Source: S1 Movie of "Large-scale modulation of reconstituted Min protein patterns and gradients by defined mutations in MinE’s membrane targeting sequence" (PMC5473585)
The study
The authors rebuild the E. coli Min system outside cells from purified MinD, MinE and ATP on artificial lipid membranes. MinD binds the membrane when it carries ATP; MinE stimulates MinD's ATPase activity, which releases MinD from the membrane. MinE can also bind the membrane directly through its membrane targeting sequence. The authors alter this sequence and test what it does.

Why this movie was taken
It shows the truncation mutant MinE Δ(2–12), which lacks the entire membrane targeting sequence, on a flat supported bilayer of E. coli polar lipids on glass. There are no cells. Green is eGFP-MinD (20% of the MinD); MinE has no colour of its own here. 1 μM MinD, 1 μM MinE Δ(2–12), 2.5 mM ATP added. Single-panel confocal time-lapse, 55 frames covering around 3 min 30 s (about 4 s per frame if evenly spaced). No clock is printed. Scale bar 50 µm.

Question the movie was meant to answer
How is MinD distributed over a flat membrane when MinE lacks its membrane targeting sequence, and does that distribution change over time?

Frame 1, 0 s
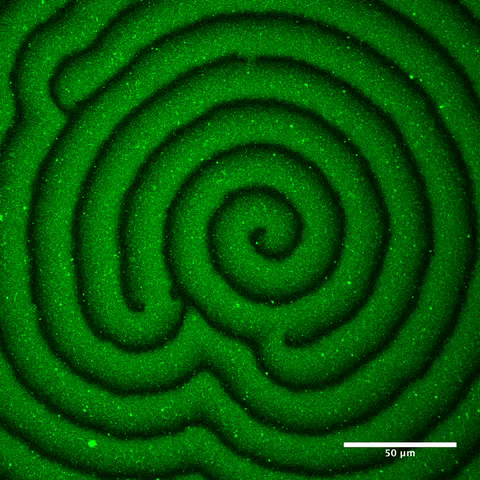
This is a reaction-diffusion system with few parts: MinD, MinE, ATP and a lipid bilayer beneath a protein solution. ATP-bound MinD docks on the membrane and recruits more MinD. MinE binds it, triggers ATP hydrolysis and releases it into solution, where MinD must reload ATP before rebinding. In earlier work with intact MinE, this cycle makes travelling waves. MinE's own membrane anchor was thought to help by keeping MinE on the membrane after MinD leaves, ready to attack a neighbouring MinD. Here the anchor is gone, so the experiment asks whether MinE held only through MinD can still organise MinD in space and time.

MinD is already patterned in this first frame. Broad MinD-rich bands, separated by narrow depleted valleys and repeating about every 20 µm, wind around a spiral core. Free band ends and kinked seams suggest that several wave sources meet here. Each band is asymmetric: MinD rises gradually on its outer flank and falls steeply on its inner one. If, as in known Min waves, MinD builds up at the front and MinE strips it at the rear, these bands should travel outward. A single frame cannot show that, so the pattern could still be static.

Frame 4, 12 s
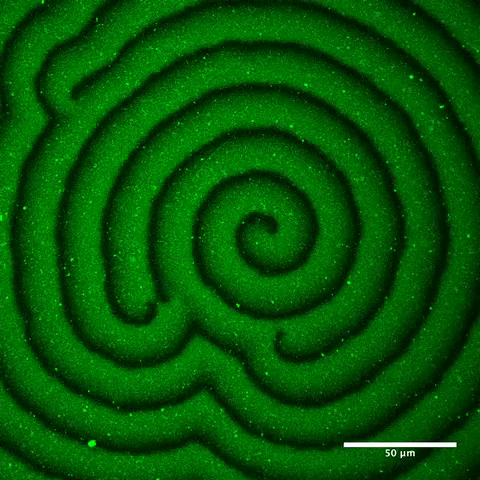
MinD is cycling on and off the membrane as a travelling wave, so this pattern is not static: MinE without its membrane anchor can still drive it. In 12 s the bands move outward by about a third of their spacing, roughly 7 µm or 0.6 µm/s, and the spiral core turns about a third of a revolution, implying a period near 35 s. Bright specks stay put while bands pass, so the membrane is not flowing. MinD instead accumulates ahead of each gradual outer flank and is lost at the steep inner one, supporting the earlier front/rear reading. Rear loss probably reflects MinE building up on MinD until hydrolysis outpaces binding.

Free ends of the depleted valleys below the core curl into hooks of opposite handedness, as expected of broken wave ends. On the left, MinD cuts the spiral arm beside its junction with the outgoing front by 4-8 s, and the freed inner end reaches the tip of the neighbouring hook by 12 s. At the outer lobe, a MinD bridge splits a joined valley, leaving a new free end. A small gap in another valley, above the core, heals.

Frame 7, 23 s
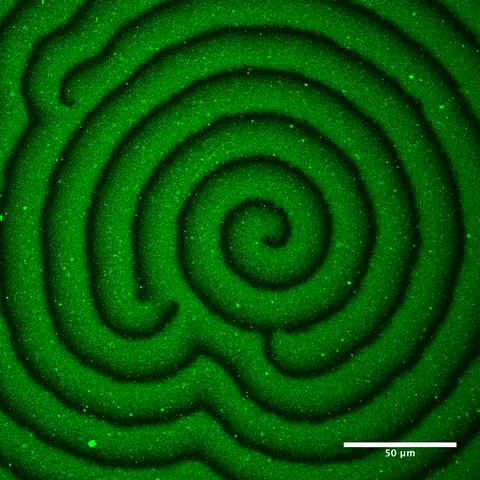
MinD keeps cycling at a steady rate while the free ends of its depleted valleys swap connections. Bands again advance about 7 µm in roughly 11 s, so without MinE's anchor the speed holds near 0.6 µm/s, with a period of just over 30 s. The core keeps winding, so it still acts as a pacemaker.

Below the core, the left hook's tip meets the end of the neighbouring inner valley. They merge briefly, then MinD refills a gap on the inner valley's side, leaving that valley shorter and the hook longer. The right hook instead grows into the passing spiral arm and joins it. Where two detachment zones meet, MinE-stimulated release probably empties the strip between them; MinD rebinding from solution then decides where a new gap opens. MinE is unseen, so this is inference.

At the outer lobe, the newly made free end is curling into a hook, as expected for a broken wave end.

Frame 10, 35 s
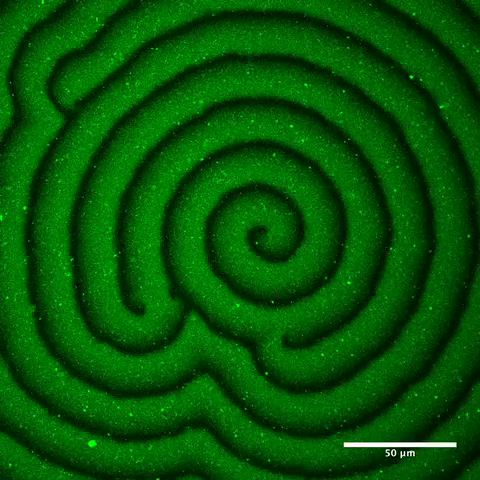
MinD keeps cycling at an unchanged pace, and a repeated sequence is emerging: a detachment front curls at its free end, joins the next front, and that front then breaks. Bands advance another 6-7 µm in about 12 s and the core turns roughly a third of a revolution, so the MinE mutant sustains the rhythm.

Below the core, the right hook's union with the spiral arm did not last on both sides. MinD refilled the arm just to the right of the junction within about 4-8 s, leaving a new free end that is starting to curl. The last note's contrast between the two hooks was therefore premature: both join, then break. The left hook has now reached the passing arm, as has the hook at the outer lobe.

The free ends thus pass from outgoing fronts to younger ones instead of being carried outward. Probably local MinE-driven release briefly depletes the junction, and MinD rebinding closes one branch; MinE itself remains unseen.

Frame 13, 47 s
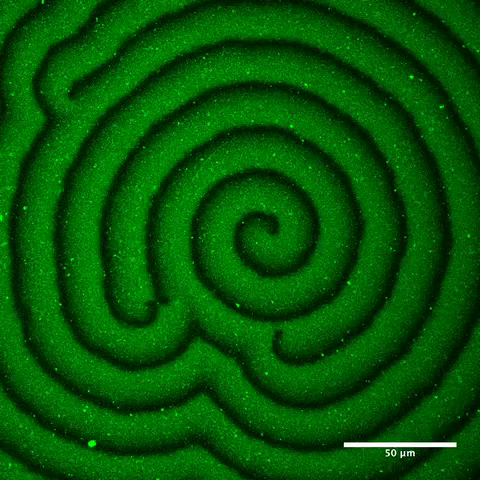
MinD is cutting successive fronts and rejoining their pieces, so broken waves leave the core region as continuous ones. At the left junction below the core, MinD refills the arm just left of the merger within about 4-8 s, mirroring the earlier break on the right. The segment between the two cuts now links the outgoing left and right fronts into one kinked front. This probably explains the aligned kinks in the older bands farther out.

The new left free end is already meeting the tip of the hook beside it, much as at 23 s, while the right free end has curled until it almost touches the next arm. At the outer lobe the joined front has also broken, leaving a free end on its upper side. MinE-driven depletion followed by MinD rebinding remains the likely cause.

Bands advance another 6-7 µm in 12 s and the core keeps turning, so these exchanges leave the basic cycle undisturbed without MinE's anchor.

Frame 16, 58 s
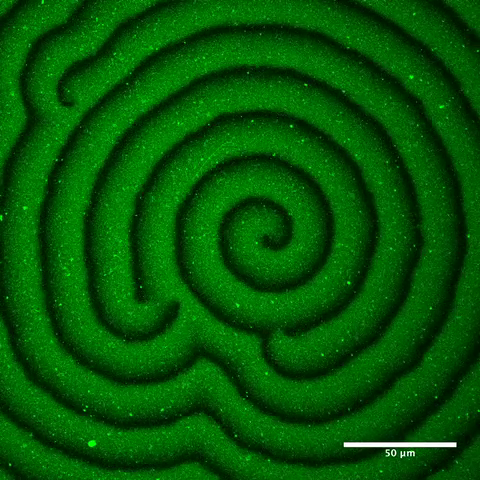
MinD is now repeating its front exchanges almost step for step, about one wave period later. Below the core, the left hook merges with the neighbouring inner valley by about 51 s. MinD then refills the inner valley's side of the junction by 54 s, leaving the hook longer and that valley shorter, as at 23 s. The right hook joins the arriving spiral arm over the same few seconds, and by 58 s MinD is opening a gap just right of their junction, as in the break seen at 35 s. At the outer lobe, the free end is again curling into a hook.

These repeats show that the exchanges follow the wave rhythm rather than being random breaks. Either each arm arriving from the core sets their timing, or every free end turns by itself at the same rate because the same MinD-MinE chemistry acts everywhere; the rhythm alone cannot separate these. Bands still advance about 0.6 µm/s and the core turns another third, so the anchorless MinE sustains a regular, self-repeating cycle.

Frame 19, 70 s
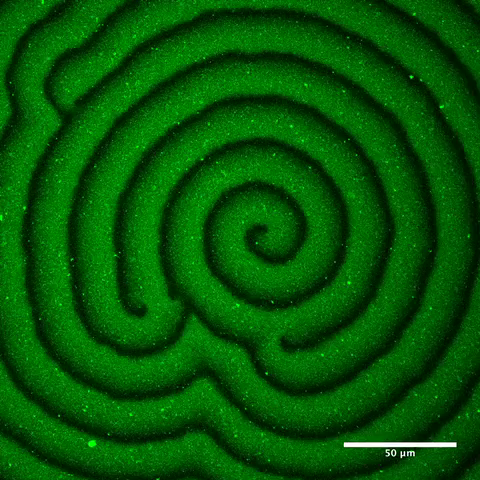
MinD has now run the whole junction sequence a second time, so a broken arm again leaves the core region as a continuous front. Below the core, MinD finishes opening the gap to the right of the right-hand junction by about 62 s, and the freed end is starting to curl by 70 s. The left hook reaches the arm at about 66 s, and by 70 s MinD is beginning to pinch the arm just left of that contact. The segment between links both hooks into a new kinked front, supporting the idea that the older aligned kinks arose this way. The outer-lobe hook also rejoins its neighbour, roughly one wave period after its last union.

The closing branch probably faces membrane inside the hook that has only just been stripped. Too little MinD may have rebound there to recruit MinE and keep detachment going, especially as this MinE has no anchor. The bands still advance 6-7 µm, with the core turning about a third.

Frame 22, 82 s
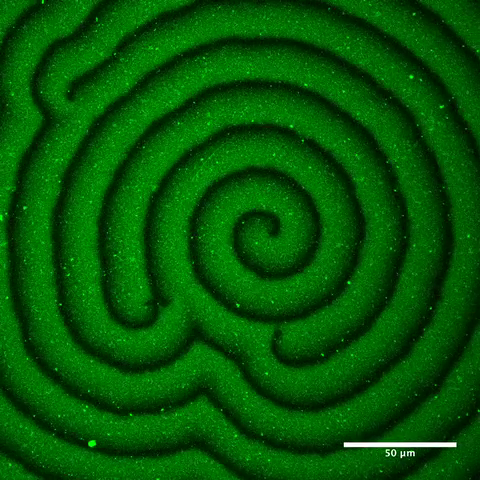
MinD is back close to its 47 s arrangement after about 35 s, roughly one wave period, so the exchanges near the core are locked to the rhythm. Below the core, MinD finishes cutting the arm left of the left-hand junction by about 74-78 s. The freed inner end then meets the tip of the neighbouring hook by 82 s, its third such contact. The right free end has curled until it almost touches the arriving arm, and at the outer lobe MinD has reopened a gap on the upper side of the junction.

The newly joined front now moves outward with a kink. The one ahead, probably joined one period earlier, keeps its own kink, further supporting that origin for the older seams.

Bands still advance 6-7 µm and the core turns about a third, with no visible slowing. ATP is probably not limiting: 2.5 mM is a 2,500-fold excess over MinD, enough for many hydrolysis cycles. Membrane-anchored MinE is thus unnecessary for sustained cycling here.

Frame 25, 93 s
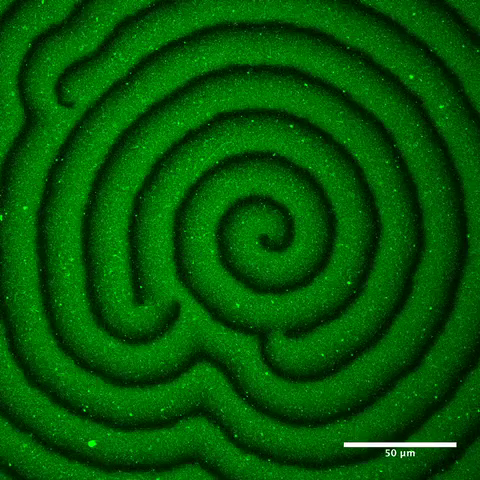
MinD is running the front-exchange cycle a third time. The inner valley below the core is recut by 89 s and the right-hand arm starts to break by 93 s, each about 35 s after its last occurrence. This ties the exchanges more firmly to the core's period.

At the left contact, the hook and inner valley meet as a small cross by 86 s, each with a short end beyond the contact. MinD then fills the connection, and the piece beyond it stays with the hook, which grows toward the next arm while the inner valley is left shorter. So the exchange probably swaps ends between detachment zones rather than simply erasing one. The right hook joins the arriving arm by 86-89 s, and MinD starts bridging the arm just right of that junction. At the outer lobe, the free end curls into a hook again.

Bands still advance 6-7 µm and the core turns about a third. MinE held only through MinD probably carries enough local memory of recent detachment to repeat this precisely.

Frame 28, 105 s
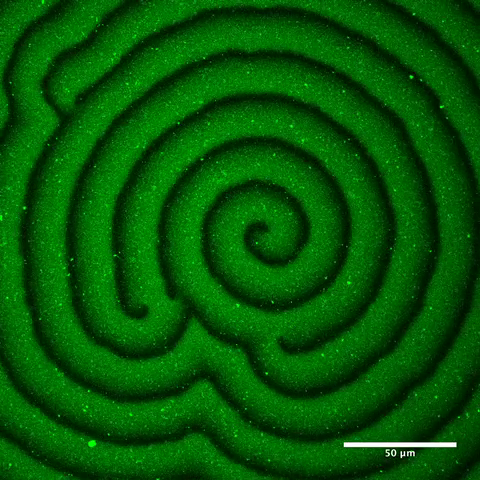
MinD completes the rest of the exchange sequence for a third time, so each arm from the core is again being cut and spliced on schedule. Below the core, the right-hand gap is open by 97 s and its freed end is curling by 105 s. The left hook reaches the arm by 97-101 s, and MinD is separating the arm just left of that contact by 105 s. The outer-lobe hook rejoins its neighbour by about 101 s, and the upper branch is starting to part.

A simpler reading now seems likely: each hook is itself a small wave centre turning once per core period, and the splicing is where its front collides with the core's. Two detachment fronts meeting head-on should die because neither has MinD-rich membrane left ahead, while their outer parts fuse into a kinked front. "Cutting" may therefore be ordinary annihilation rather than a separate step.

The core tip turns another third within a few micrometres, and bands advance about 7 µm, so anchorless MinE sustains the rhythm.

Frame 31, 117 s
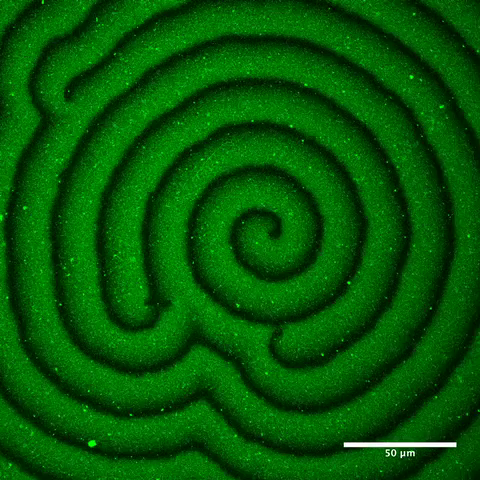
MinD completes its third run of front exchanges, returning close to its 82 s arrangement. Below the core, rebinding MinD fully separates the arm left of the left-hand junction by about 109 s, and the joined segment leaves as another kinked front. The freed inner end and the hook tip then close in on each other and, by 117 s, meet as a small cross with short ends on both sides. The right hook curls until it nearly touches the arriving arm. At the outer lobe, the upper gap is open by 109-113 s and its free end begins to hook.

The left contact formed between 82 and 86 s last time, so with 4 s sampling its repeat brackets the period at about 31-35 s. The band spacing of 19-20 µm divided by the speed of nearly 0.6 µm/s puts it close to 33 s.

The free ends stay near the same sites while their fronts advance about 7 µm. Probably local MinE and MinD densities left by the last passage set where each tip turns, so anchorless MinE still preserves the pattern's layout.

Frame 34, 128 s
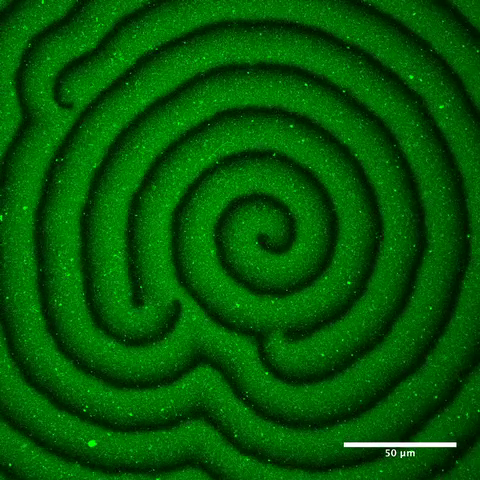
MinD starts a fourth run of front exchanges on the same roughly 33 s schedule, so the cycle shows no sign of running down without MinE's anchor. At the left contact, MinD thins the link of the small cross by 121 s and fills it by 124 s, leaving the inner valley blunt. The hook grows toward the arriving arm and nearly touches it by 128 s. Comparing successive periods, the inner valley left behind supplies the next hook: it moves outward, curls at its free end and takes the old hook's place. The site therefore probably persists as a wave centre while its fronts are renewed.

The right hook joins the arm by 121-124 s, and MinD is opening the gap just right of that junction by 128 s. The outer-lobe end has curled close to its neighbour.

The newest kink advances about 8.5 µm while smooth fronts advance 7 µm; just after it fused, over 105-117 s, it covered about 13 µm. This fits two merged fronts each moving perpendicular to itself, which makes their meeting point travel faster and should gradually flatten the kink.

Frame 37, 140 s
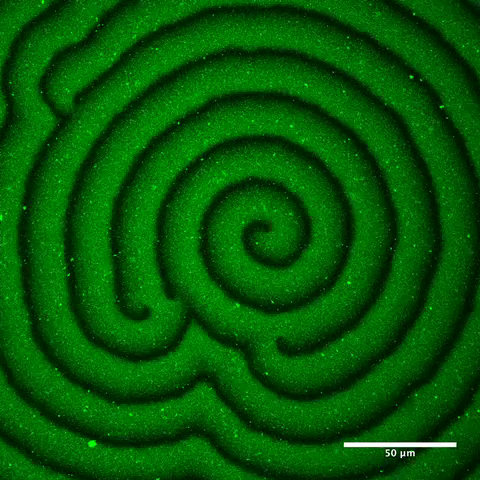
MinD finishes the fourth run of exchanges on schedule, so the mutant still sustains its rhythm. Below the core, MinD fully opens the right-hand gap by 132 s and the freed end curls by 140 s. The left hook meets the arm by about 132-136 s, and by 140 s MinD has refilled the arm left of that contact, about one period after the last such cut. At the outer lobe, the hook fuses with its neighbour and the upper branch is parting by 140 s.

The kink that left in the previous round now moves about 8 µm, only slightly more than the 7 µm of smooth fronts, so most of its extra speed came soon after fusion.

A patch of membrane stays below half of its MinD range for about 12 s of each cycle, and in the deepest quarter for about 7 s. MinD then takes about 13 s to rise from 10% to 90% of that range and another few seconds to peak, but only 5-6 s to fall. Rebinding is thus the slower stage and fills most of the period, while release, once MinE takes over, is fast and cooperative-looking even though this MinE cannot anchor itself.

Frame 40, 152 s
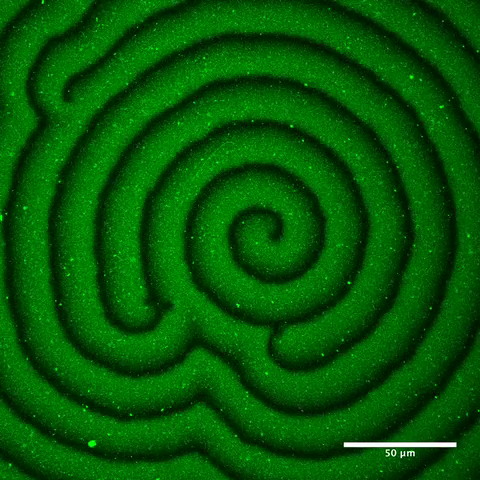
MinD begins a fifth round of front exchanges on the same roughly 33 s schedule, so neither the rhythm nor the layout is drifting noticeably. Left of the core, the hook and inner valley meet by 148 s, matching the crosses at 86 and 117 s within the 4 s sampling. By 152 s MinD is thinning their link while a short end extends toward the arriving arm. The right hook curls inward and reaches the spiral arm by 152 s. The outer-lobe free end is hooking again.

The newest kink advances about 13 µm, compared with about 7 µm for smooth fronts, while the one ahead moves about 8-9 µm. This supports the idea that a sharp junction outruns its arms just after fusion, then slows as it flattens.

Without an anchor, released MinE probably persists at the rear by quickly rebinding nearby MinD. Dense MinD could thus provide the local retention once attributed to the membrane targeting sequence, though MinE itself is unseen.

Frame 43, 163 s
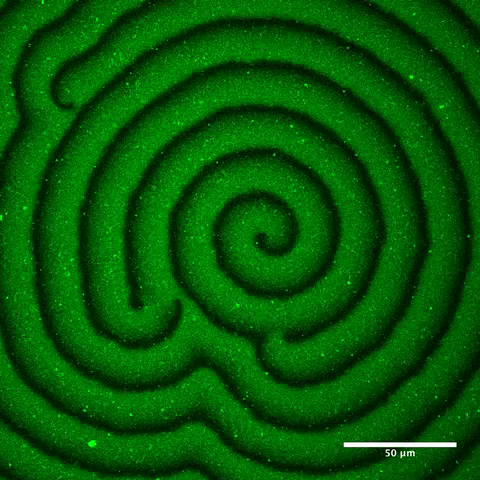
MinD repeats the early steps of its fifth exchange round on time, so the roughly 33 s rhythm of anchorless MinE is still steady. Left of the core, MinD fills the thinned link by 156 s, leaving the inner valley blunt. By 163 s the separated hook has turned toward the arriving arm and nearly touches it. The right hook stays joined to the arm while MinD starts filling the arm just right of the junction by 159 s and has largely separated it by 163 s. At the outer lobe, the free end has curled almost to its neighbour.

The two newest kinks lie about 25 µm apart and the next older pair about 22 µm, against 19-20 µm between most smooth fronts. Spacing that shrinks with age is firmer evidence than frame-to-frame speeds that a fresh junction outruns its arms and then slows toward them.

Bands remain similarly dense as they pass, so MinD rebinding probably still balances MinE-driven release. Whether the missing anchor changes wavelength or speed needs an intact-MinE comparison.

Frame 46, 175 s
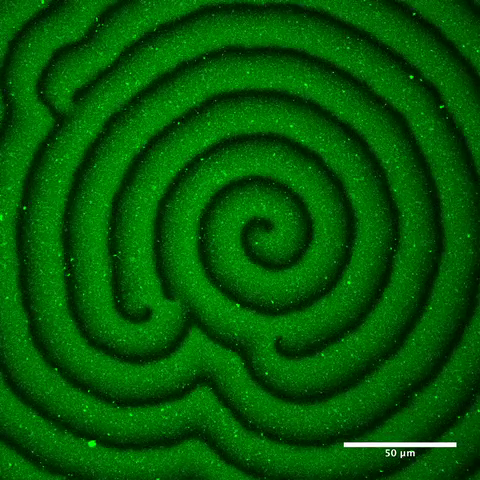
MinD completes its fifth round of cuts and splices on time, so this mutant's cycle still shows no sign of running down. Left of the core, the hook meets the arriving arm by 167 s, and by 171-175 s MinD has rebound across the arm just left of the contact, about one 33 s period after the last such cut. The right-hand gap is open by 167 s and its free end is curling by 175 s. At the outer lobe, the hook fuses with its neighbour by 167-171 s and the upper branch has parted by 175 s.

The core's detachment tip turns about another third, circling a few micrometres of membrane. A fixed speck at the tip's edge at 163 s lies in MinD-covered membrane by 175 s, with the depleted zone curving around it. MinD therefore rebinds quickly behind the tip, probably giving MinE new targets for the next turn. A membrane defect could pin the core, but a freely rotating spiral would look similar; this speck sits about 6 µm from the centre of rotation, so it is not itself the pivot. Smooth fronts still advance about 7 µm.

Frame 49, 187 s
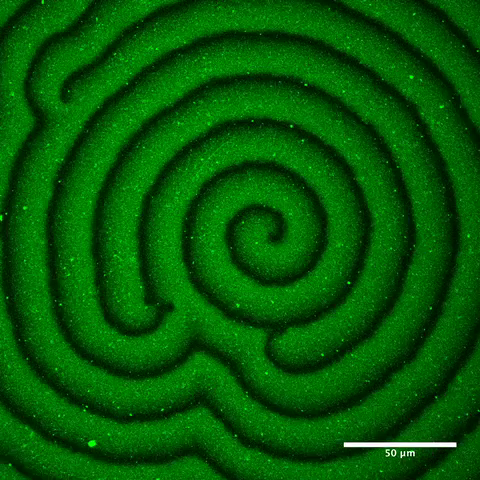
MinD has begun a sixth round of front exchanges in the same order, so cycling still persists without MinE's anchor. Left of the core, the hook tip and inner valley almost touch at 179 s and join by 183 s. By 187 s MinD is thinning their link while the hook's short end points toward the arriving arm. The right hook curls inward and reaches the spiral arm by 187 s, and the outer-lobe free end hooks again.

Three repeats of the left contact, from 82-86 s to 183 s, again fit a period near 33 s within the 4 s sampling, with no sign of slowing: smooth fronts still advance 6-7 µm, and the core turns about another third.

The near-constant period probably means that bulk MinD and MinE keep being replenished by release and rebinding, so no pool is visibly running down. Anchorless MinE thus appears able to redistribute from spent to fresh MinD quickly enough, though its route, along the membrane or through solution, remains unseen.

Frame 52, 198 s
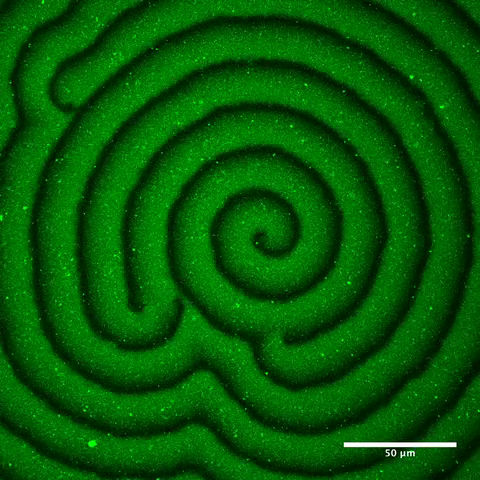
MinD's detachment tip at the core has again come full circle to where it was, so anchorless MinE drives a spiral that rotates about a fixed centre, which has moved well under 1 µm since the start. The tip turns about another third and by 194-198 s lies beside the same fixed speck it touched at 163 s, one period earlier. This matches the roughly 33 s rhythm and suggests that each turn meets membrane with nearly the same MinD load, probably because rebinding finishes before the tip returns. It still cannot separate free rotation from pinning at a defect.

The sixth exchange round continues on time. Left of the core, MinD fills the thinned link by about 191-194 s, leaving the inner valley blunt while the hook nearly touches the arriving arm by 198 s. MinD also opens a gap just right of the right-hand junction by 194-198 s, and the outer-lobe hook is just reaching its neighbour. Smooth fronts again advance 6-7 µm.

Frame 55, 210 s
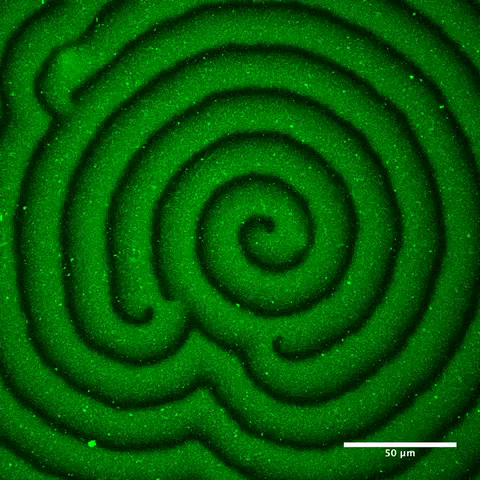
MinD completes its sixth round of front exchanges on time. After about six and a quarter periods, anchorless MinE still drives MinD waves with no visible decline. Left of the core, the hook meets the arriving arm by 202 s, and by 210 s MinD has rebound across the arm just left of the contact. The right-hand gap is open by 202 s and its free end is curling by 210 s. The core turns another third and smooth fronts advance 6-7 µm.

At the outer lobe, the hook fuses with its neighbour by 202 s and the upper branch parts by 206-210 s. Just behind the passing depleted valley, inside the lobe, a hazy bright patch about 10 µm across builds between 202 and 210 s and ends roughly a third brighter than a normal band. It could be MinD rebinding early where local MinE is low. But it also veils part of the valley beside it and has soft edges, so an out-of-focus fluorescent body in the solution above the membrane is at least as likely.

Over this flat membrane, then, MinD forms ordered spiral waves that change continuously but keep their layout. The membrane targeting sequence is dispensable for these waves; MinE binding through MinD probably suffices. Effects on their speed or spacing need an intact-MinE comparison.

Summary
MinD-ATP binds the bilayer and recruits more MinD. MinE, bound to MinD, triggers ATP hydrolysis and release, and MinD reloads ATP and rebinds. MinE and nucleotide state are unseen, so that mechanism comes from prior work; the movie shows only MinD density.

At 0 s MinD already forms a spiral of broad bands about 19-20 µm apart, separated by narrow depleted valleys. By 12 s the bands are moving outward, with MinD accumulating on the gradual front and leaving at the steep rear, while bright membrane specks stay put. At a given point MinD takes about 13 s to rise but only 5-6 s to fall. This continues to 210 s at about 0.6 µm/s with no visible weakening. The period is 33.4 s, the same early and late, giving about six and a quarter cycles. The core keeps rotating in place. Free ends at two sites below the core and one at the outer lobe repeatedly join, part and curl with the same period, sending kinked fronts outward.

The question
Without MinE's membrane targeting sequence, MinD is organised into travelling spiral waves: dense bands alternate with depleted valleys across the flat membrane. The distribution changes continuously at any point, while the overall layout persists. The movie answers both parts clearly. The 0 s frame shows the distribution, 0-12 s shows the travel, and 58, 105, 163 and 210 s show that wavelength and period hold.

MinE's anchor is therefore dispensable for sustaining MinD waves under these conditions. Later work agrees: MinE's short MinD-activating peptide made no pattern alone, but did once dimerised, without the anchor (PMC6922632). The movie does not show how the pattern started, where MinE was, or whether losing the anchor alters speed or spacing. Intact-MinE waves on flat bilayers have been reported 65-100 µm apart at about 0.6 µm/s (PMC5217063), but lipids and conditions also change spacing, so intact MinE is needed in the same assay.

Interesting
1. The free ends turn about five nearly fixed centres: the core, one to its right below, two about 12 µm apart to its left below, and one at the outer lobe. The core centre moves under 1 µm in the whole movie and the others no more than about 2 µm, and all share the 33 s period. They may be separate spirals that turn at the rate set by the same chemistry, tips entrained by the core, or tips pinned at membrane defects. I am confident of the repetition, unsure of the cause. Bleaching would not reset the wave, so photo-uncaging ATP locally, or patterning defects into the bilayer, would test this.

2. Newly fused kinks outrun smooth fronts, covering about 12-13 µm in their first 12 s against 7 µm, then slow to 8-9 µm; at 163 s the newest pair is 25 µm apart and the next 22 µm. This may be geometry, or depletion where two fronts meet may speed release. I am fairly confident of the effect. Kink angle and speed could be compared with a constant-normal-speed model, alongside labelled MinE.

3. A hazy bright patch about 10 µm across builds inside the outer lobe from 202 to 210 s, absent at the matching phase of earlier cycles. It may be early MinD rebinding where MinE is scarce, or an out-of-focus aggregate or lipid body above the membrane. My confidence is low because it appears only at the end. Longer imaging at several heights with lipid and MinE labels would distinguish these.

